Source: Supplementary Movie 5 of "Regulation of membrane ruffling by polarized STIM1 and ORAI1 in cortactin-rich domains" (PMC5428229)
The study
The authors ask whether STIM1, a calcium sensor of the endoplasmic reticulum, and ORAI1, a plasma membrane calcium channel, have a role in membrane ruffling and cell migration. They use cultured cells, a calcium-channel inhibitor and CRISPR/Cas9 knock-out lines.

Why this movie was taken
It belongs to a set comparing wild-type U2OS human osteosarcoma cells, STIM1 knock-out cells, and knock-out cells given STIM1 back. Here, STIM1 knock-out U2OS cells were transiently transfected with STIM1-mCherry and GFP-cortactin. Cells positive for mCherry were chosen, but only GFP is shown, in greyscale in a single panel. Cortactin is a regulator of the actin cytoskeleton, and its GFP signal is used to follow membrane ruffling. Wide-field epifluorescence, live at 37 °C in Leibovitz's L-15 medium with 10% serum; one image every 3 s for 10 min. No clock or scale bar is visible in the frames supplied; scale is not stated.

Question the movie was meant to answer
How do the cell edge and the GFP-cortactin signal behave over time in STIM1 knock-out cells that express STIM1-mCherry?

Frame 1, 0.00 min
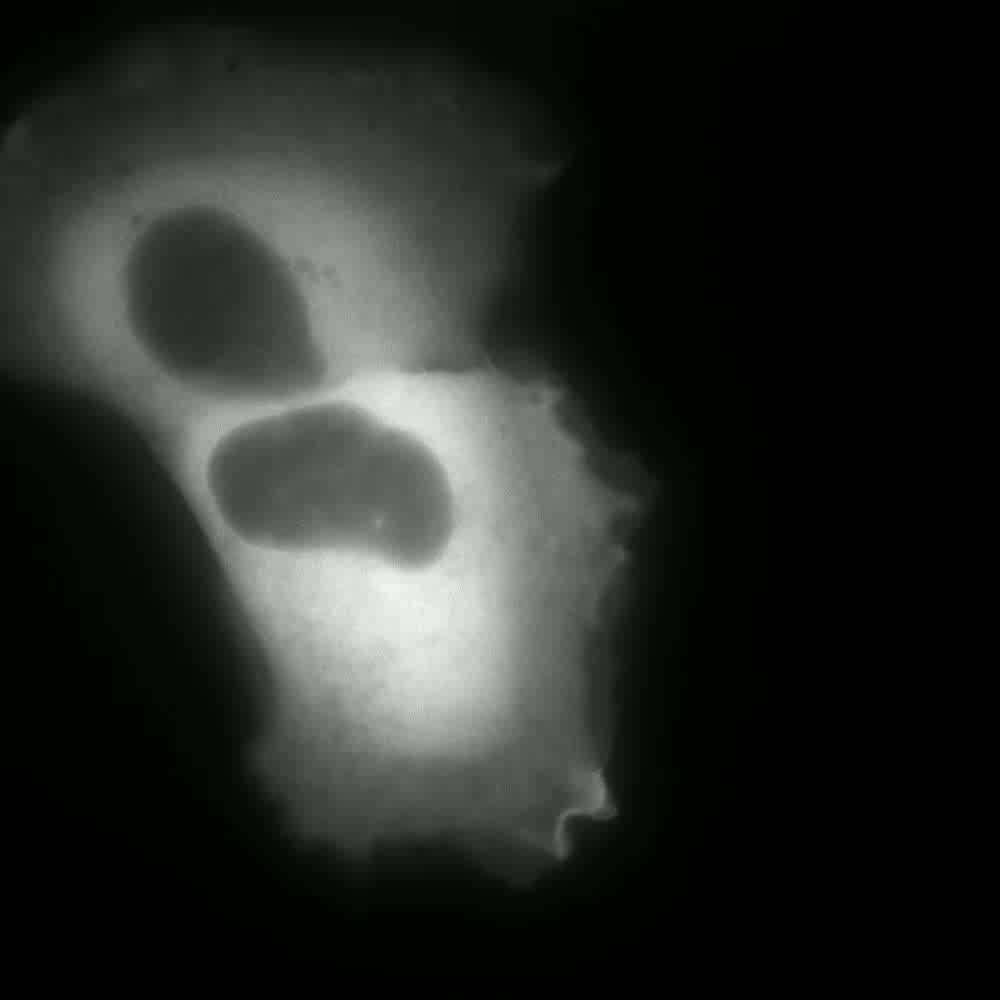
Two neighbouring STIM1 knock-out U2OS cells, pressed together near their nuclei, are expressing GFP-cortactin, with STIM1-mCherry present but not displayed. Cortactin binds the Arp2/3 complex and branched actin filaments and stabilises the branches, so it concentrates where actin polymerisation pushes the membrane into lamellipodia, and in ruffles, where a protrusion lifts and folds back. STIM1 senses falling calcium in the endoplasmic reticulum and opens ORAI1 channels at the plasma membrane. The experiment asks whether returning STIM1 is accompanied by an active, ruffling edge; one movie can show that behaviour, but only comparison with the other lines can credit it to STIM1.

At the start, most cortactin is a diffuse cytoplasmic pool, largely excluded from both nuclei and brightest around them, where the cell body is thicker and wide-field imaging sums more signal. The brighter cell already seems polarised in its edge activity: its broad, thin outer margin is scalloped, and one corner carries a sharp, curved cortactin-rich fold, probably a ruffle. Its opposite side is smooth and concave, as expected of an edge under tension with little protrusion. The dimmer neighbour, probably expressing less GFP-cortactin, has only faint enrichment at a few corners. Whether these structures are moving cannot be told from a single frame.

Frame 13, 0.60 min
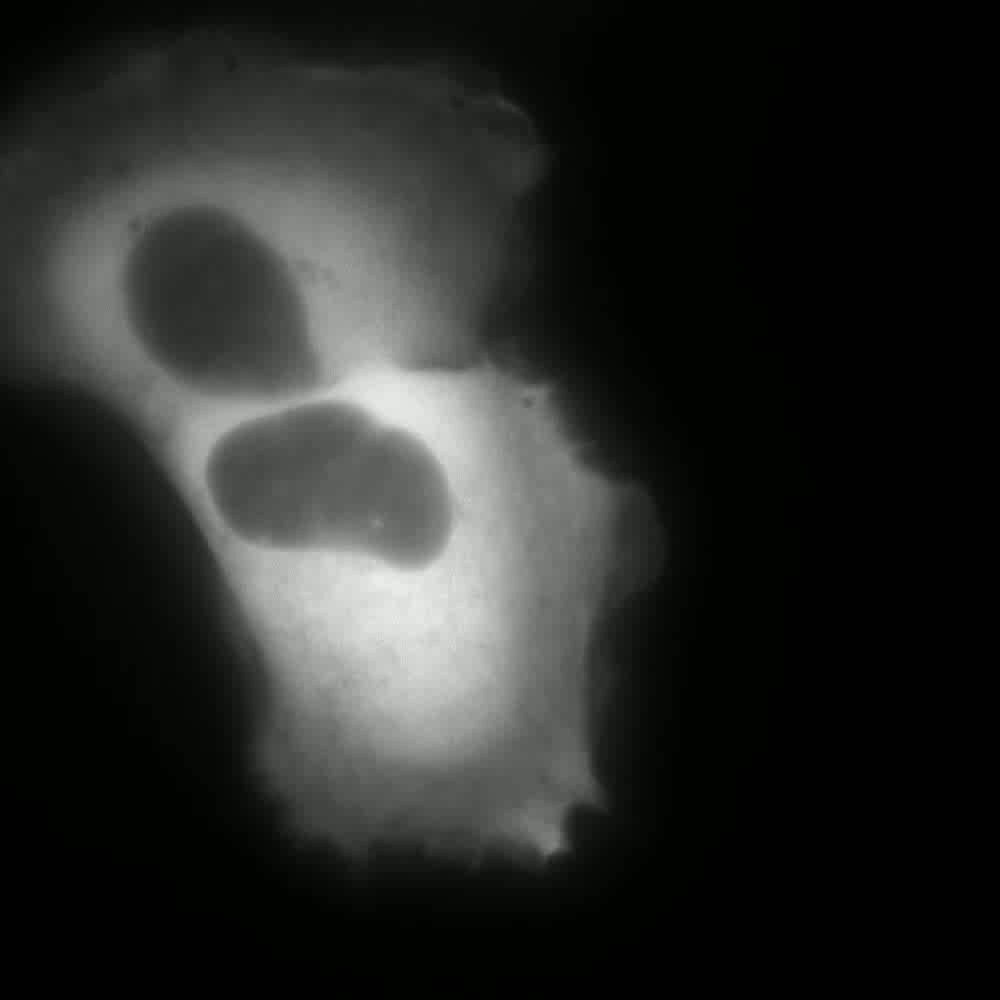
The edge of both cells is turning over within tens of seconds while their nuclei and cell bodies stay almost still, so actin is being remodelled locally rather than the cells migrating. In the brighter cell, the sharp cortactin-rich fold at the corner gradually loses definition and becomes a broader patch as the thin margin beside it withdraws. The corner's cortactin signal rises slightly until about 0.4 min and is still near its starting level at 0.6 min, so the fold has changed shape without a net loss of cortactin. This supports the earlier reading of a ruffle, which probably folded back and is flattening onto the cell; disassembly of its branched actin is not yet evident.

Further along that cell's outer margin, a faint rounded lobe pushes out, clearest late in the interval. Its low signal suggests a very thin sheet, probably a lamellipodium, though without a clear cortactin rim a bleb is not excluded. The neighbour also becomes active: one free corner bulges outward with a fine cortactin-lined rim, consistent with new Arp2/3-driven assembly, while the enrichment at its opposite corner fades. The brighter cell's concave side remains quiet.

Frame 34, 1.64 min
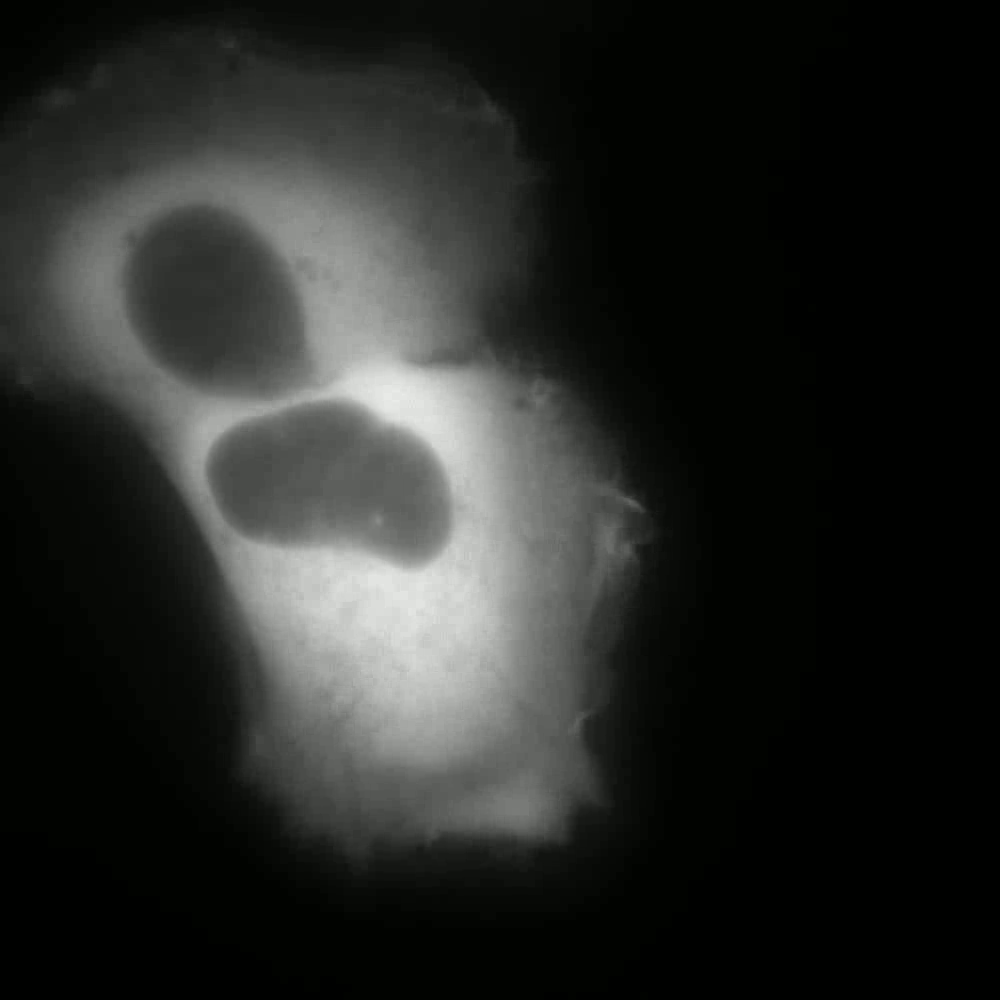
The brighter cell turns its faint lobe into a cluster of ruffles, showing a cycle of protrusion followed by lifting and folding. Until about 1.1 min the lobe stays a thin, cortactin-poor sheet, reaching furthest at about 1.0 min. Cortactin-rich streaks then appear within it as its edge draws back, and by 1.5 min they sharpen into bright, curved folds at a ragged edge. The main streak travels toward the cell body by about a tenth of the nucleus's length in half a minute, the direction expected of a ruffle. Probably the sheet adhered weakly, so that continued Arp2/3-driven assembly and rearward actin flow buckled it upward. This favours a lamellipodium over the bleb left open earlier, since a bleb rebuilding its cortex should gain a more even rim. Folded membrane also stacks cytoplasm in wide-field, so not all the brightening need be recruitment.

A smaller fold arises further down the same margin. The old corner ruffle spreads and loses roughly 40% of its excess cortactin signal, consistent with its actin now being disassembled. The neighbour's bulge withdraws, and faint cortactin patches appear on its far margin. Activity thus shifts between edge sites while the nuclei hold position.

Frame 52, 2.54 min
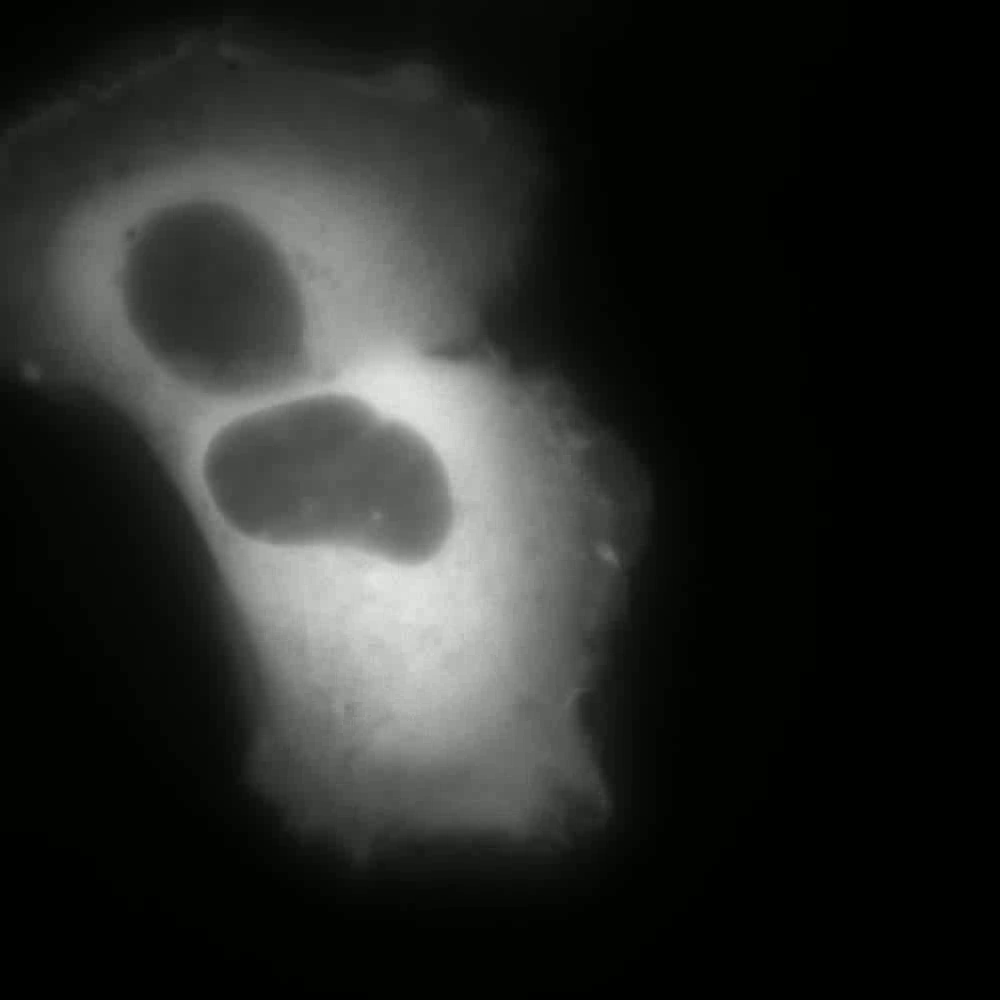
The brighter cell is starting a second round of protrusion where its ruffles formed. Until about 2.1 min the ruffle cluster shrinks to a few short, sharp folds while the edge advances little. From about 2.2 min a faint, smooth-edged sheet spreads past them, leaving cortactin along the former edge as a line that breaks into patches and one compact bright spot. The sheet looks much like the earlier lobe before it ruffled, so protrusion probably resumed from actin at the old edge while the folded network was dismantled. Its low signal again reflects thinness, and does not show that Arp2/3 activity is absent.

The smaller fold lower on this margin persists, and the nearby corner puts out a faint rounded lobe. In the neighbour, patchy cortactin on the far margin becomes a more continuous thin rim and a small bulge gathers signal, suggesting assembly along a wider front. Both nuclei stay in place, so this remains edge turnover without net migration.

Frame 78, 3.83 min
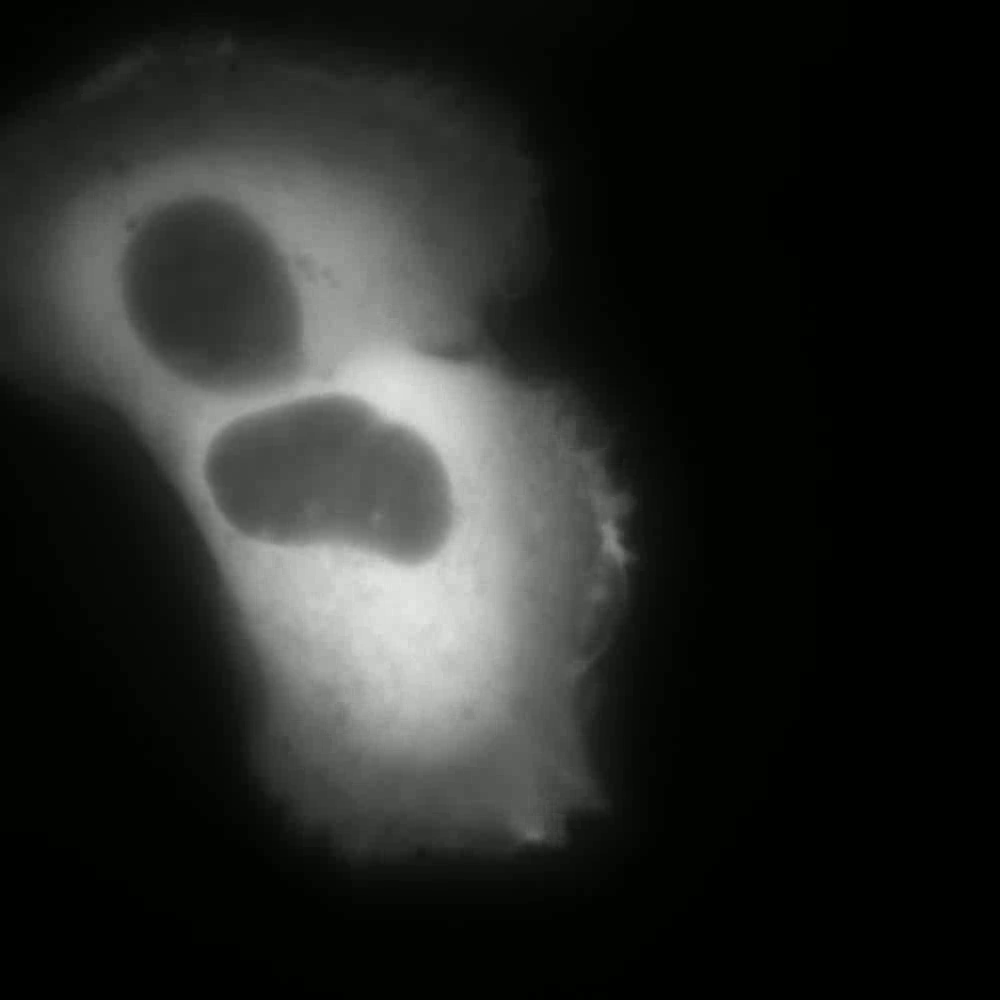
The brighter cell completes a second protrusion-to-ruffle cycle on an overlapping stretch of edge, so this margin is repeatedly active. The thin sheet gains cortactin spots along its front by about 3.0 min. These join into a sharp curved fold by 3.4 min, which moves back toward the cell body by about a tenth of the nucleus's length and becomes a ragged cluster slightly behind the sheet's furthest reach. This strengthens the lamellipodium reading: branched actin probably kept assembling while poorly anchored membrane lifted and was drawn back. From 3.6 min, a smooth, finely cortactin-lined sheet spreads just beside the cluster, bounded by the smaller fold, suggesting that protrusion is spreading sideways.

At the lower corner, the faint lobe folds into a cortactin-rich ruffle by 3.0 min, leaving a pointed tip, then broadens and shrinks to a small bright patch. The neighbour keeps a separate schedule: its small bulge flattens and its corner enrichment breaks up and fades, while from about 3.2 min a thin lobe, edged in places by cortactin, spreads on its free side near the contact. Its far rim breaks up and sharpens again as a short cortactin-lined segment by 3.6 min. Gain and loss at different sites of one cell point to local control of actin. The nuclei barely move.

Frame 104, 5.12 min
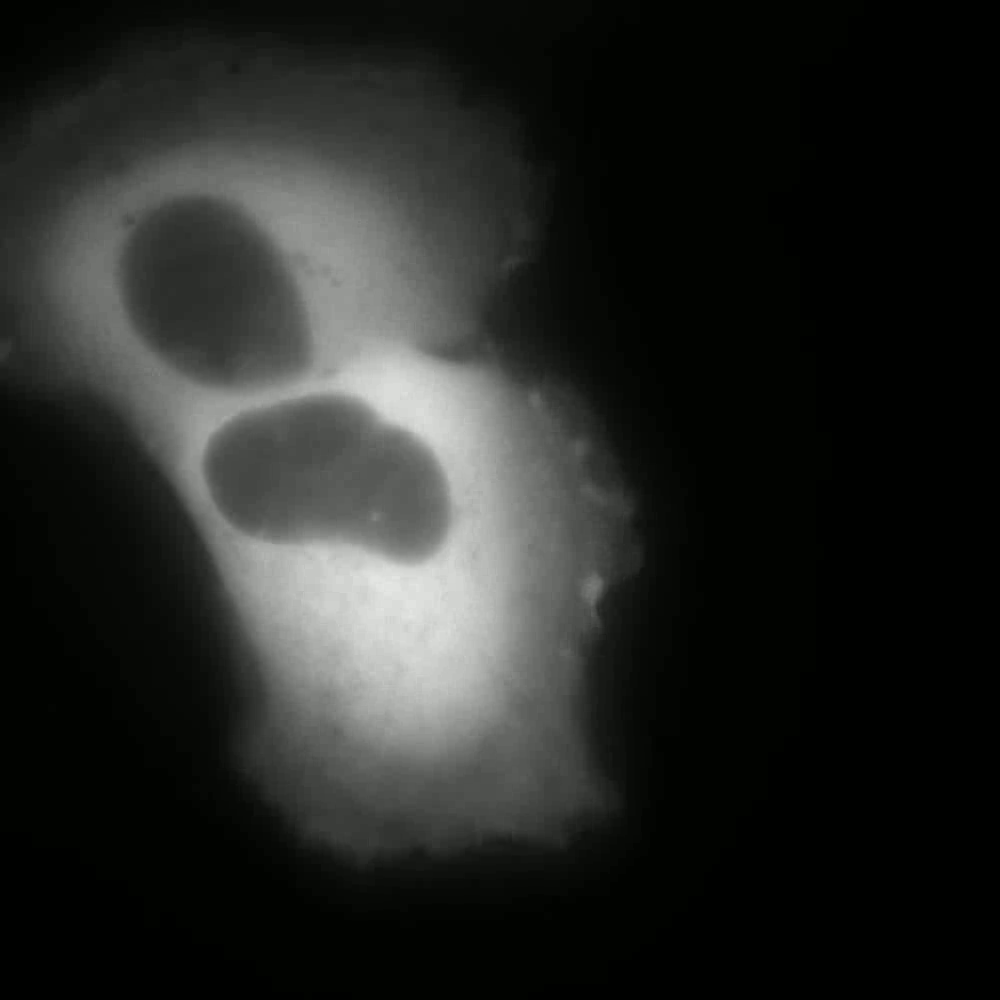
The brighter cell is dismantling one ruffle while starting a third round of protrusion further along the same margin, toward its neighbour. The ragged cluster condenses into a sharp fold by about 4.3 min, draws out along the edge, then shrinks to a compact cortactin-rich spot by 4.9 min as the adjoining sheet withdraws. That sheet therefore did not sustain the sideways spread suggested earlier. A compact remnant like this probably holds branched actin and folded membrane not yet cleared.

Nearer the neighbour, a cortactin line sharpens along the margin at about 4.5 min, then breaks into patches as a faint sheet extends beyond it. This repeats the earlier switch from ruffle to sheet, supporting renewed actin assembly ahead of an older network.

The lower-corner ruffle loses its cortactin patch. The neighbour's far rim also fades, while small cortactin-rich spots appear at two other edge sites. Its nucleus tapers slightly toward the contact, but neither cell body clearly moves.

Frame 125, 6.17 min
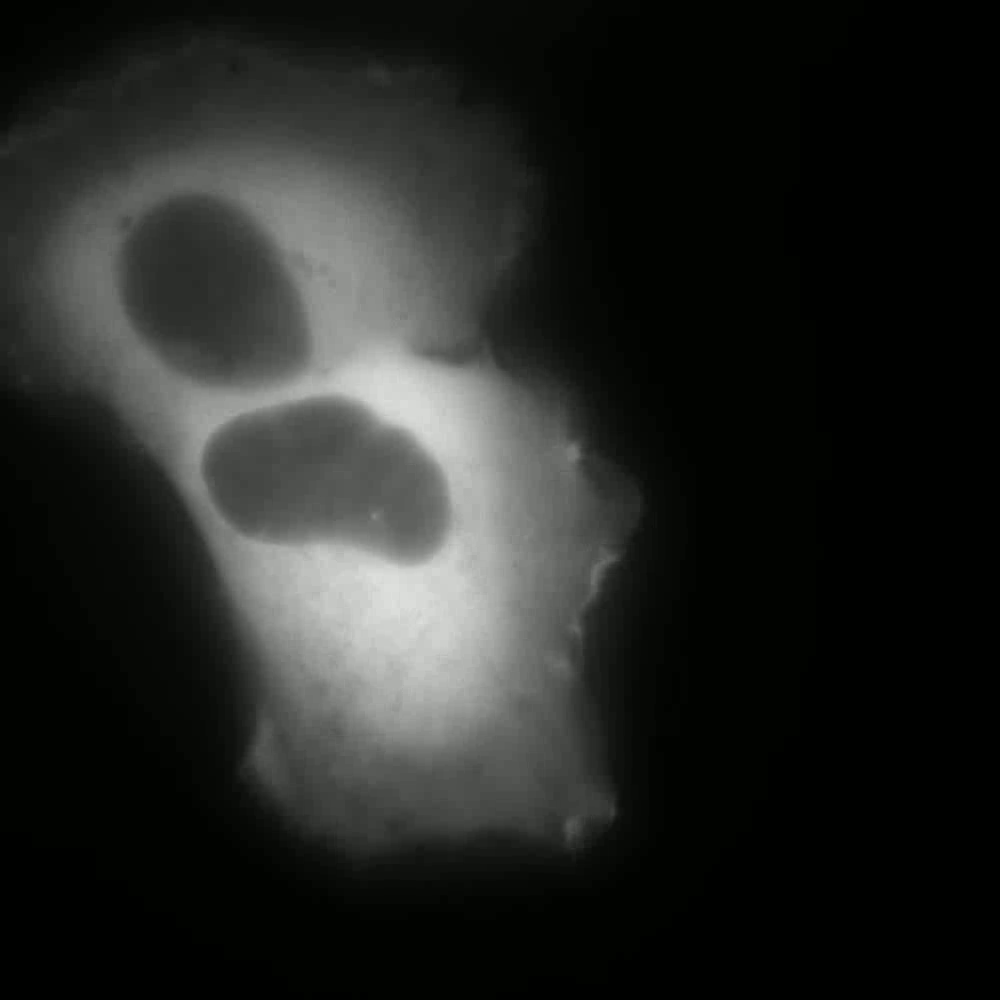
The brighter cell carries its third protrusion into ruffling while reopening sites that had gone quiet, so cortactin-rich actin is again being redistributed around its edge. The patches near the neighbour thin out to one compact focus as the margin beside it withdraws. The sheet between this focus and the old ruffle site persists as a smooth, thin, rounded lobe. At the lobe's lower end, a small curl appears by about 5.5 min and extends into a sharp, wavy cortactin line by 5.8 min, while the earlier remnant fades. This probably reflects fresh branched actin in an edge that is folding up, rather than the old ruffle simply persisting.

The lower corner regains cortactin spots from about 5.8 min, and the corner at the end of the concave side gains a faint fold. The concave stretch itself stays smooth, so local geometry or tension may confine protrusion to corners and convex edges. The neighbour briefly sharpens a thin rim on its far margin as its earlier spots fade. Both nuclei hold position.

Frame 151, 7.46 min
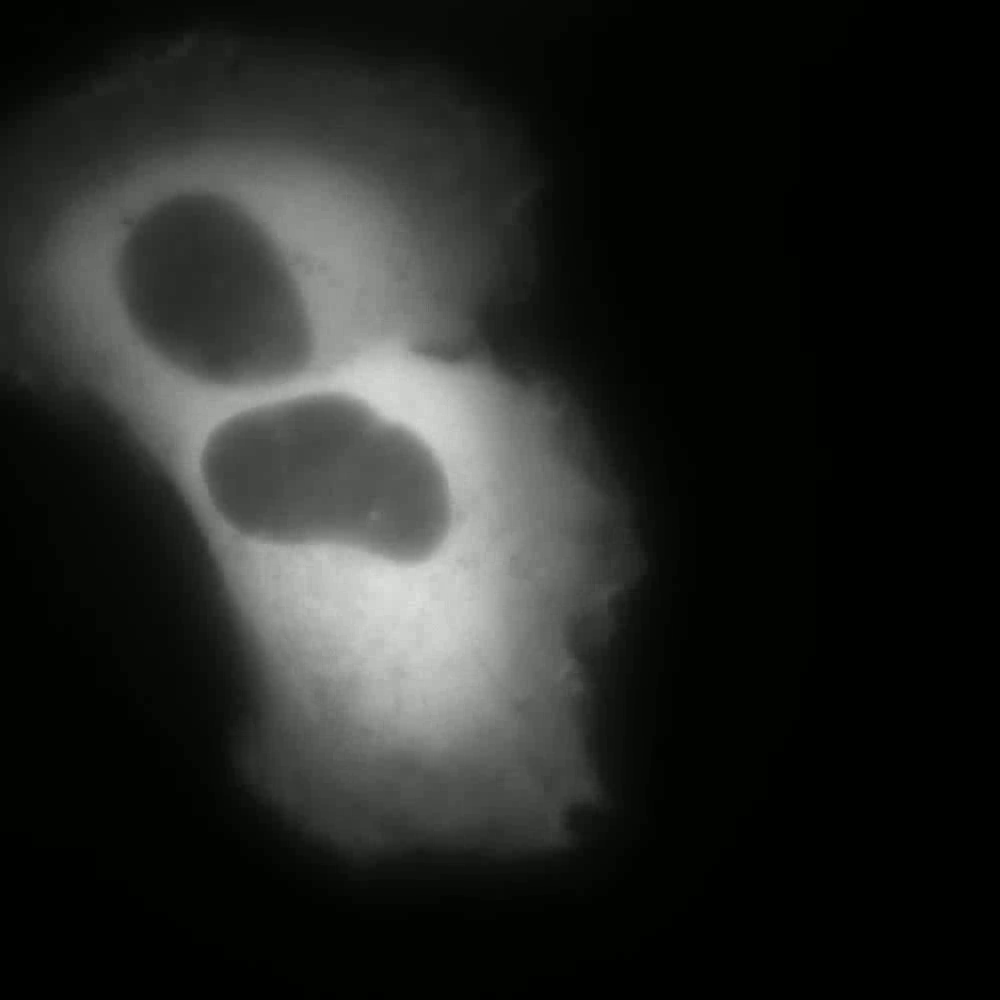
The brighter cell takes apart most of its cortactin-rich folds and starts a fourth, broader protrusion along the same outer margin. The wavy ruffle and the compact focus near the neighbour both fade by about 6.9 min, while the lobe between them narrows to a point. From about 6.7 min a faint, poorly outlined sheet spreads beyond the remnant of the wavy ruffle, and later past the narrowed lobe, repeating the switch from ruffle to sheet. New protrusion therefore begins while the old folds are still fading. Branched actin is probably being disassembled there and its components reused for new assembly.

Lower on the margin, a short cortactin line sharpens by 6.7-7.0 min, then breaks up by about 7.3 min. The lower-corner spots spread and dim as a notch opens there, suggesting local retraction. The fold beside the concave side also fades. In the neighbour, the far rim fades and a small fold forms on the free side, with faint membrane beyond it. The nuclei stay put, and their outlines remain as crisp as before, so the softer edge reflects a real loss of folds rather than defocus.

